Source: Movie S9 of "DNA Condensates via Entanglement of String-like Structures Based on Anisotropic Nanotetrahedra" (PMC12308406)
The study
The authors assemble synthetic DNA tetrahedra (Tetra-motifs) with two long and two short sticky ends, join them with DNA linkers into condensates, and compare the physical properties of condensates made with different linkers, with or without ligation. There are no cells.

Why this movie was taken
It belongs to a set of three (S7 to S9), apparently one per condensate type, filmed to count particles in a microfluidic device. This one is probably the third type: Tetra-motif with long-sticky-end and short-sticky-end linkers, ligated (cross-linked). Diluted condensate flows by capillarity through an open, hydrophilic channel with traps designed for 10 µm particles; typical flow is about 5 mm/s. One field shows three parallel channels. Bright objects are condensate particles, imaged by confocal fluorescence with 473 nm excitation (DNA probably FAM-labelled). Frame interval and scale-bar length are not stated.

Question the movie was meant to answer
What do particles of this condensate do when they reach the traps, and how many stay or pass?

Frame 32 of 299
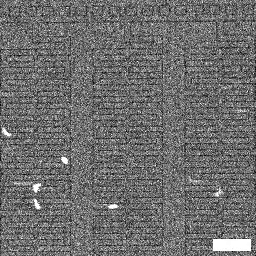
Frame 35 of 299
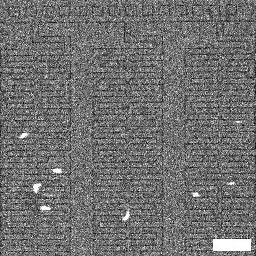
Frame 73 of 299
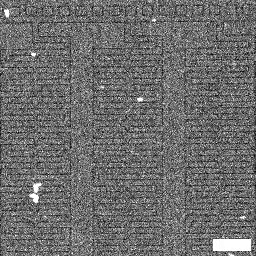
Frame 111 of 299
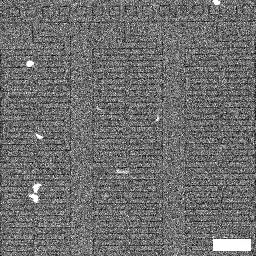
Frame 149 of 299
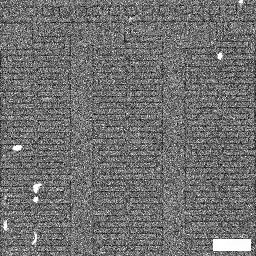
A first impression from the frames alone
A condensate rests against a captured one for about 80 frames, then leaves as a separate body without fusing. Seen: a third body arrives as a streak, forms a side lobe on the second captive by frame 57, and keeps a steady outline. At frame 137 it peels away along the row, just after a small fast condensate passes. The second captive is left compact, with about the size and position it had at frame 52. Inference: the contact was strong enough to survive flow, but the bodies did not merge. Ligation may leave few free sticky ends to bridge the surfaces. Alternatively, the hold was only flow pressure across the mouth of the gap and the passer changed that pressure. This separates weak surface contact from network fusion in one event.

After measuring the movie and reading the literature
A DNA blob parks on another, then leaves
Once in 22 encounters with already filled traps, a soft DNA particle parked against the trapped one for 80 frames and then left as a separate body; this may be ordinary trap hydraulics, and it does not measure stickiness.

What could not be tested comes first: contact force, exchange of material, depth, and the comparison with other condensate types. The other two wide-field movies have no persistently filled trap, and the captive's pixels are mostly saturated.

The event itself is real. In 1 of 22 detected encounters with a filled trap in this movie, an arriving condensate stayed; the other 21 passed within about six frames. It passed captive 1 without stopping, entered the next row at frame 56, and lay across the mouth of captive 2's trap from frame 57 to 136. By frame 137 it was separate and moving away. Captive 2 kept its position, area and saturated brightness.

The first reader's "steady outline" needs correcting. At frames 110-112 the downstream tip brightened and the upper shoulder faded, with no permutation in 500 as large. No passer was in the row. The passer came at 133-134, the shape differed at 135-136, and the body left at 137. A trigger is plausible but rests on one event chosen afterwards, and the earlier shift shows that the body could move without it.

The holding force is inferred. The body filled the space between two captives and lay over a gap that narrows from 13 to 4 um. If captive 2 leaks, flow should slow past the mouth. Two passers with measurements on both sides did slow, from 17.9 to 12.1 and from 15.4 to 11.0 px per frame, while comparable bodies at captive 1 did not. That supports leak flow weakly. Against it, three of four bodies at this same mouth were not held, so leak flow alone is not enough. Adhesion therefore stays possible, though the same body did not stick to captive 1. The 21 passing encounters are weak negatives, because overlap in the image does not prove contact.

The ligation idea is untested. In Movie S5, ligated but without the cross-linking linker, two bodies also touched and later parted, with uncertain identities.

The paper counts trapped and passing particles; the passages searched do not discuss this contact. Figure 4c(iii) and Movie S6 show a body beside captives that moves off. Supplementary Figures S7 and S8 could be read only as captions. DNA droplets in the liquid state fuse on contact. What is left as new is one long hold with a clean departure. I call it a single transient double occupancy, of low interest until two-colour, unsaturated imaging compares the condensate types.

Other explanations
(1) Surface adhesion between the condensates, alone or added to flow, about 0.25. For: 80-frame hold, clean separation, one body held where three others at the same mouth were not, which surface variation could explain. Against: 21 of 22 encounters moved on, including the held body itself when it passed captive 1 at frames 52-55 and a large body overlapping captive 2 at frame 167. Projected overlap does not prove contact, so these 21 are weak negatives.
(2) Ligation leaving few free sticky ends, hence no fusion: untested. No unligated cross-linked sample among the three condensate types studied, and no measurement of sticky ends at the surface. S5 (ligated, no S-linker) also shows contact then parting, so it may not be specific to cross-linking.
(3) Overlap in depth without contact, about 0.07. The 14 um channel leaves little room for bodies of this size, but 2D data cannot exclude it.
(4) Display artefact, about 0.02. Arrival, reseating and departure are followed in successive frames, with no duplicates.
Trigger, as a separate question: disturbance by the passer is more likely than coincidence but not established. For: timing and the shape difference at 135-136. Against: spontaneous reseating at 110-112, n = 1, and an after-the-fact choice.

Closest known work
Nearest opened: PMC12308406 (source; search passages and Figure 4). Same device, same material; Figure 4c(iii) and Movie S6 already show a body beside captives that moves off. Left as new: only the 80-frame hold with one reseating and a clean departure, in one event.
PMC10044877 (passages read): liquid DNA droplets collide and fuse, more slowly with longer sticky ends. Contrast case; different motif, temperature, and no trap.
PMC6592940 (one passage read): soft microgels deform through constrictions; the passage does not cover a second body on a trapped one.
PMC9416254 (one passage and abstract): serpentine least-resistance cell trap; same principle; the passage does not cover double occupancy.
PMC9803713 (abstract only, not opened): discontinuous clogs of rigid particles in tapered channels; related, rigid.
Tan and Takeuchi's trap-and-bypass arrays are a recollection; search a check did not return that paper. No opened paper was found that shows double occupancy and release, so "known kind" rests on general knowledge of such traps.

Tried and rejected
Mass transfer from captive brightness: no change, but about 17 of 24 px saturated, so weak.
Contact test: all three later or overlapping passers at captive 2 raise the pixels just above it (by 124, 112 and 75, frame SD 9.4). This is projected overlap only; for frame 133 the value includes the parked body, so it says nothing about the passer.
Speed drop as leak test: kept as indicative only (n = 2 with both sides). Speeds in other rows scatter from about 9 to 18 px/frame.
Streak sums for identity of arriving and departing body (6408 at frame 56; 4478, 6308, 5843 at 137-139): blur and box dependent, not used.
Tether: none seen by eye in frames 137-139; a dim one would be missed.
Late rise of the smoothed difference signal at 130-136: contaminated by the passer's streak, discarded.
S7 and S8: bodies stop at successive empty traps and go through, so no comparison at a filled trap.
Opening the docx images of Figures S7 and S8: failed.

